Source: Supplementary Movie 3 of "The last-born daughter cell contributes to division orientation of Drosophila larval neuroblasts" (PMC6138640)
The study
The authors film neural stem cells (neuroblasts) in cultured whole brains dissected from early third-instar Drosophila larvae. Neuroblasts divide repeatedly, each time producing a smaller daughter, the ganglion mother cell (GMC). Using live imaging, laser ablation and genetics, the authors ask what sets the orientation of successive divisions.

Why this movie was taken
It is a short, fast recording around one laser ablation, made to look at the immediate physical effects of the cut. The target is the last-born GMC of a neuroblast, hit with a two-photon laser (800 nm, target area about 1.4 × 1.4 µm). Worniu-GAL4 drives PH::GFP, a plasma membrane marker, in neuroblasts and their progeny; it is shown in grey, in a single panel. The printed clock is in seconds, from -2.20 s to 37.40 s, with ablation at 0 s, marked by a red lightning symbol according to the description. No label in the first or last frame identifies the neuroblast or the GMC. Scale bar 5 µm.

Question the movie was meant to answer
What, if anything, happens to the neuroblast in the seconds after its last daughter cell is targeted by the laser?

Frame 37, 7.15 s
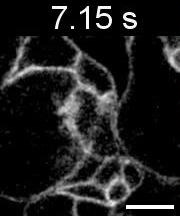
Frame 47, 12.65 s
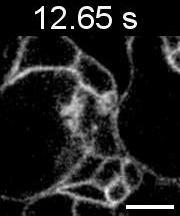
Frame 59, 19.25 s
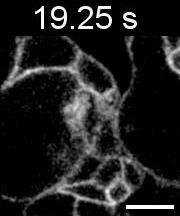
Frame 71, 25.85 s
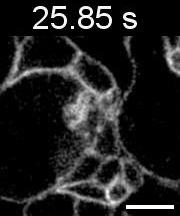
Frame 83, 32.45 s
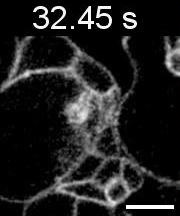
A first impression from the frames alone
A PH::GFP-rich lobe grows at the mother-daughter contact, away from the cut. Seen: the compact knot broadens from about 3-7 s and becomes a rounded lobe 2-3 µm across that stays bright to the end, while the lower interface fades into grain. Known: PH domains of this kind bind membrane phosphoinositides, so signal can rise through more membrane or more lipid. Inference: the lobe could be crumpled slack membrane, a tuft of extensions collapsing or coming into the plane, or a local phosphoinositide or vesicle response. Its confinement to the knot, instead of the whole slack interface, suggests that this spot is specialised.

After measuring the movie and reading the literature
An existing membrane tuft broadens after the cut
In one filmed stem cell, the bright knot on its contact with the destroyed daughter spreads into a wider patch without exceeding its earlier peak brightness, probably because a membrane tuft that was already there is carried or tilted into view as the cells deform.

One event is the whole basis for the kinetics: Movie 3 is the only recording with frames under a second, and 0 of 5 other movies can repeat it. The decisive tests, a fast z-stack and a second membrane marker, do not exist here, so what follows about cause is inference.

A neuroblast carries a tuft of plasma membrane extensions on its contact with the last-born daughter. In Movie 3 the bright knot there broadens into a lobe after the cut. This is real: its area rises 39-44% at three thresholds, while an uncut ring-shaped cell stays flat at two of them, and it moves about 1.3 µm into the collapsing daughter's space. It does not become brighter than before the cut: the peak falls from 209 to 175, then recovers to 196. The lobe's own box gains 20% against undamaged cells, but lobe and lower interface together stay at 0.97-1.05. Signal is mostly moved, not made.

The reader's claim that the change is confined to the knot is half right. The opposite wall also spreads and gains signal after the cut, yet loses area at the highest threshold, so the bright core is at the knot and only the haze is general.

The likeliest explanation is displacement of an existing tuft. A tuft is present at this contact in 5 of 5 other movies. In Movie 8, one uncut neuroblast, it is a rounded lobe of similar size, and a 0.8 µm change of plane alters its area by as much as Movie 3's growth. Whether such a shift occurred in Movie 3 is unknown. Collapsed daughter membrane probably contributes: ablated cells elsewhere turn diffuse.

Some displays go against a regular lobe after ablation. Supp. Fig. 2 has none at the contact at 9 s, and I see none in Fig. 3a at 28 minutes. Movies 5 and 7 and Fig. 2d do show bright patches minutes later. All are single planes.

The paper describes these extensions, their restriction to this contact, and their persistence after ablation, shows a post-ablation lobe in Fig. 2d, and told referees that tubules can leave the displayed plane. What it does not describe, as far as I read, is the broadening within seconds. Later work sees neuroblast membrane features with three unrelated markers, which makes a lipid-specific reading less needed but does not exclude it.

So the specialised spot is already reported. What remains new is a small kinetic detail in one cell, most simply read as a known structure changing position.

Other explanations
1. Collapsed GMC membrane/debris as the main source (about 16%). For: the opposite wall goes diffuse; the control ablation in Supp. Fig. 2 gives grain in the collapsed cell; in Movie 7 the remnant is a PH::GFP-filled round body. Against: the core is brightest at the old tuft, while the opposite wall loses bright area at threshold 115.
2. Active mechanical reorganisation of the extensions as tension falls (about 9%). For: onset within seconds, conserved lobe-plus-interface signal. Against: no rise of peak above its pre-cut value; no tension or actin measurement.
3. Local phosphoinositide or vesicle response (about 5%). For: +20% in the lobe box, peak rising from 10 s on. Against: conserved total with the lower interface, no lipid-independent marker. Not excluded.
4. Display or bleaching artefact only (below 1%): uncut references return to 0.99-1.02 and the ring's area is flat at two of three thresholds.

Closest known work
PMC6138640 (opened; the source): same tuft and marker, persistence after ablation; left over is only the broadening within about 40 s, in one cell. PMC8174105 (opened): neuroblast membrane features and progeny contacts seen alike with farnesyl, PH and CD8 markers; no ablation in the passages read, and it need not be the same structure. PMC10331462 (not opened; abstract): apical mitotic protrusions. PMC10787898 (not opened; abstract): membrane tubules on de-adhesion in HeLa cells, analogy only.

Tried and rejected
Line profiles after 26 s discarded (lobe merges with opposite wall). Rigid drift rejected as cause. Earlier claim that the opposite wall is an equal second patch narrowed: it fails at the highest threshold. Earlier claim of only a few per cent net gain narrowed to the compartment: the lobe box gains 20%. Z steps in Movie 8 served as positive control for focus. Movies 4-7 cannot test kinetics. Literature searches gave no match among the titles returned.

